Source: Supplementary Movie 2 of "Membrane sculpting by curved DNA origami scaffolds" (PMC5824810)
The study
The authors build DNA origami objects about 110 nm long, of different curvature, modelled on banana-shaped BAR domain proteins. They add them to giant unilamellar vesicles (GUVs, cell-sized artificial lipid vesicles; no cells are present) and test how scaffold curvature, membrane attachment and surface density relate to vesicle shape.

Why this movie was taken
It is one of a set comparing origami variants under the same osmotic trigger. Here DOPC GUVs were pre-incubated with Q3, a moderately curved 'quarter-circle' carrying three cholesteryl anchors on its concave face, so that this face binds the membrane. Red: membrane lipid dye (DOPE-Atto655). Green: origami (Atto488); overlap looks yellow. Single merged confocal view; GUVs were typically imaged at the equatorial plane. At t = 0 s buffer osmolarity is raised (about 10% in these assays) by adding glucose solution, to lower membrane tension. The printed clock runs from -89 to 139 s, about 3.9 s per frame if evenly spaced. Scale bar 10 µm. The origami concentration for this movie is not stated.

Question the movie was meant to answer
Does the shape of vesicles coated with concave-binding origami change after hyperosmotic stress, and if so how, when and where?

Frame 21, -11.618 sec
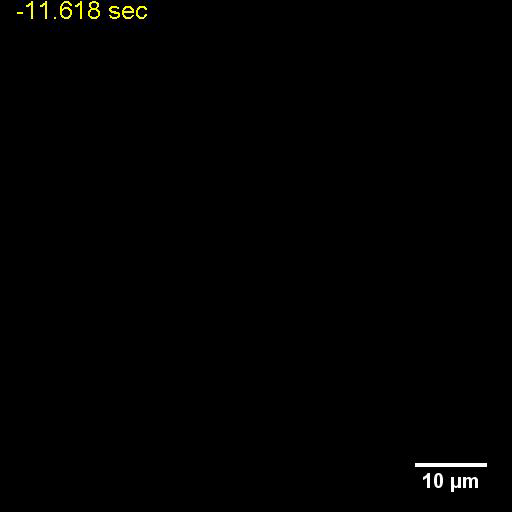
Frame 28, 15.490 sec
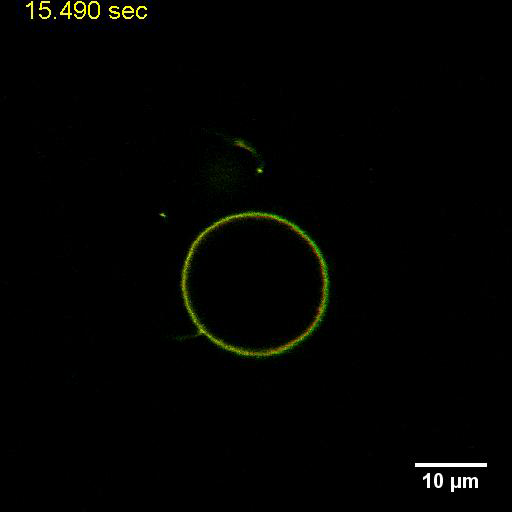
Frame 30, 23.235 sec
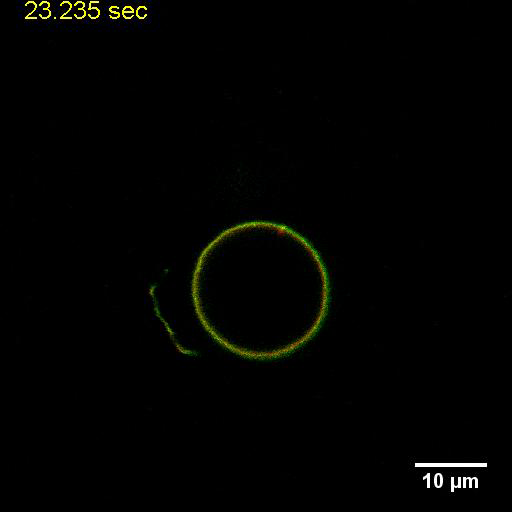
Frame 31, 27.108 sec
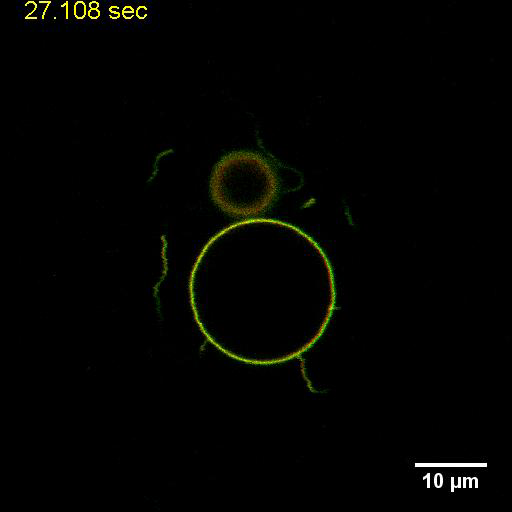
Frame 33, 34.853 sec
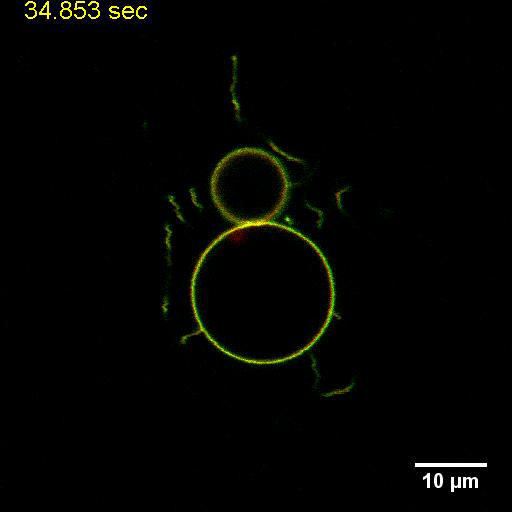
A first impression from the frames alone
The body loses far more apparent membrane area than the visible tubules seem to hold. Seen: the large contour goes from about 22.6 to 18.9 µm while staying round and sharp. If both sections are equatorial, that is roughly 480 µm² of lost area. The notes trace about 50 µm of tubule per section for both vesicles. At a guessed width of 100 nm this holds only about 16 µm², less than the area of the single 3 µm internal vesicle (about 28 µm²). Inference: most of the area is out of plane, in unresolved structures, internalised or lost. One thin section may sample only a few percent of the tubule cloud, so tubules could still account for it, but this is untested. The companion Q0 and QR3 vesicles lose similar area without long tubules, so a second, Q3-independent membrane sink is plausible.

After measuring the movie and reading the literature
Tubules may hold most of the missing membrane
After an osmotic shock this coated vesicle really loses about 30% of its outer surface, but one thin optical slice shows only a small part of the surrounding tubules, and scaling that slice to three dimensions (an estimate that assumes symmetry, in one vesicle pair) gives the tubules enough membrane to account for most of the loss.

A sealed vesicle that loses water keeps its lipids, so if it stays round the surplus membrane must go elsewhere. The first reader noticed that this vesicle shrinks a great deal while the tubules in each image seem to hold almost nothing. What cannot be tested here should come first: there is no z-stack and only one Q3 vesicle pair.

The shrinkage is real. The large vesicle goes from 22.5 to 18.9 µm, about 480 µm² or 30% of its surface and 41% of its volume. It is not a focus shift: in frames 28-30 focus did slip and the outline widened as geometry predicts, whereas a fake of this size would widen it to about 6 pixels and it stays at 3.25. The ~50 µm of tubule per slice is also right (56±10 µm).

The apparent shortfall comes from comparing a whole sphere with one slice. Treating tubule pixels as samples of rings around the pair, with the vesicle wall as dye standard, gives about 450 µm² by lipid dye and 600 µm² by origami, against about 10 before the shock. Lipid dye reaches 60% of 480 µm² in 27 of 28 frames but all of it in only 7 of 28; origami in 28 and 24. Simulated sections show the method tends to read low. With the paper's 220 nm diameter rather than the guessed 100 nm, traced length gives about 760 µm²; with 100 nm, about 350.

Several measurements pull the other way. The two sides of the pair differ (356 and 539 µm²), less than half of the pool lies nearest the large vesicle (198 of 448 µm²), and the small vesicle probably shrank too, raising the pair's loss to about 620 µm². Median tubule brightness suggests thinner tubes, 0.12-0.16 µm. Tubules can plausibly hold most of the loss; up to about 40% may be elsewhere, or detached.

Four of four vesicles in the three other movies shrink as well, without long tubules. Q0 shows red clumps and QR3 inner red patches, so other stores exist; nothing shows that Q3 vesicles depend on them.

The loose end is the size of the loss: the recipe should remove about 9% of volume, not 36-41%. Poor mixing of the dense shock solution would explain it, but this is inference.

Storage of deflation-released area in tubes is known (PMC6081385). What is left as new is a single-pair estimate for origami tubules.

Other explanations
A. Change of section plane: rejected for the plateau by ring sharpness; true of frames 28-30 only. <3%.
B. Large Q3-independent sink in this movie. For: proximity split (198 µm² by the large vesicle), +9% red on the wall with flat green (at most ~100 µm²), one red-only internal vesicle (~28 µm² by the reader's estimate). Against: no inner shoulder in the near-wall red profile, no rise in interior green, pooled balance nearly closes. As the main sink ~15%; as a minor one ~40%.
C. Other sinks in the controls: QR3 gains inner red patches (8 -> 18-43 grey levels) and Q0 red clumps, one vesicle each. This shows other routes exist; it does not show that Q3 uses them. QR3 ring brightness rose in both channels (~1.8x red, ~1.5x green) while background noise fell, so a gain or display change is possible and its absolute balance is unsafe.
D. Lysis or shedding: ring dye falls with area, as shedding also predicts, and one slice cannot show that every filament is still attached. Part of the 'tubule' pool could be detached. ~12% as the main route.
E. Compression of the bilayer by 30%: excluded on established knowledge.

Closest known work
Nearest: PMC6081385 (opened): DOPC/DOPG GUVs deflated by evaporation; gives apparent area loss of the mother vesicle and says the excess area is stored in tubes (<200 nm). Same principle; differs in inward tubes, lipid asymmetry, slow deflation. Left as new: only a single-vesicle estimate for outward origami-coated tubules, and the mismatch between nominal and observed volume loss.
PMC10859933 (opened): hypertonic glucose on sucrose GUVs; excess area folds into inward buds whose total area is plotted; a precedent for inner red structures in QR3.
PMC8564416 (opened): nanotubes as area reservoir, 20-25% deformation on aspiration.
PMC4956757 (abstract only): I-BAR tube diameter from intensity.
PMC5824810 is the source. No paper found does this balance for origami tubules.

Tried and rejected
Section-plane artefact. Frames 28-30 as size data (defocused). Area columns of a check (unit slip). Vesicle-centred weighting: ~430 µm² red over baseline in frames 36-45. Dividing tubules between vesicles by nearest surface: 198 and 250 µm², reported but not trusted, since filaments mix. QR3 as an absolute dye balance (possible gain or display change). No z-stack and no second Q3 movie, so no direct test.

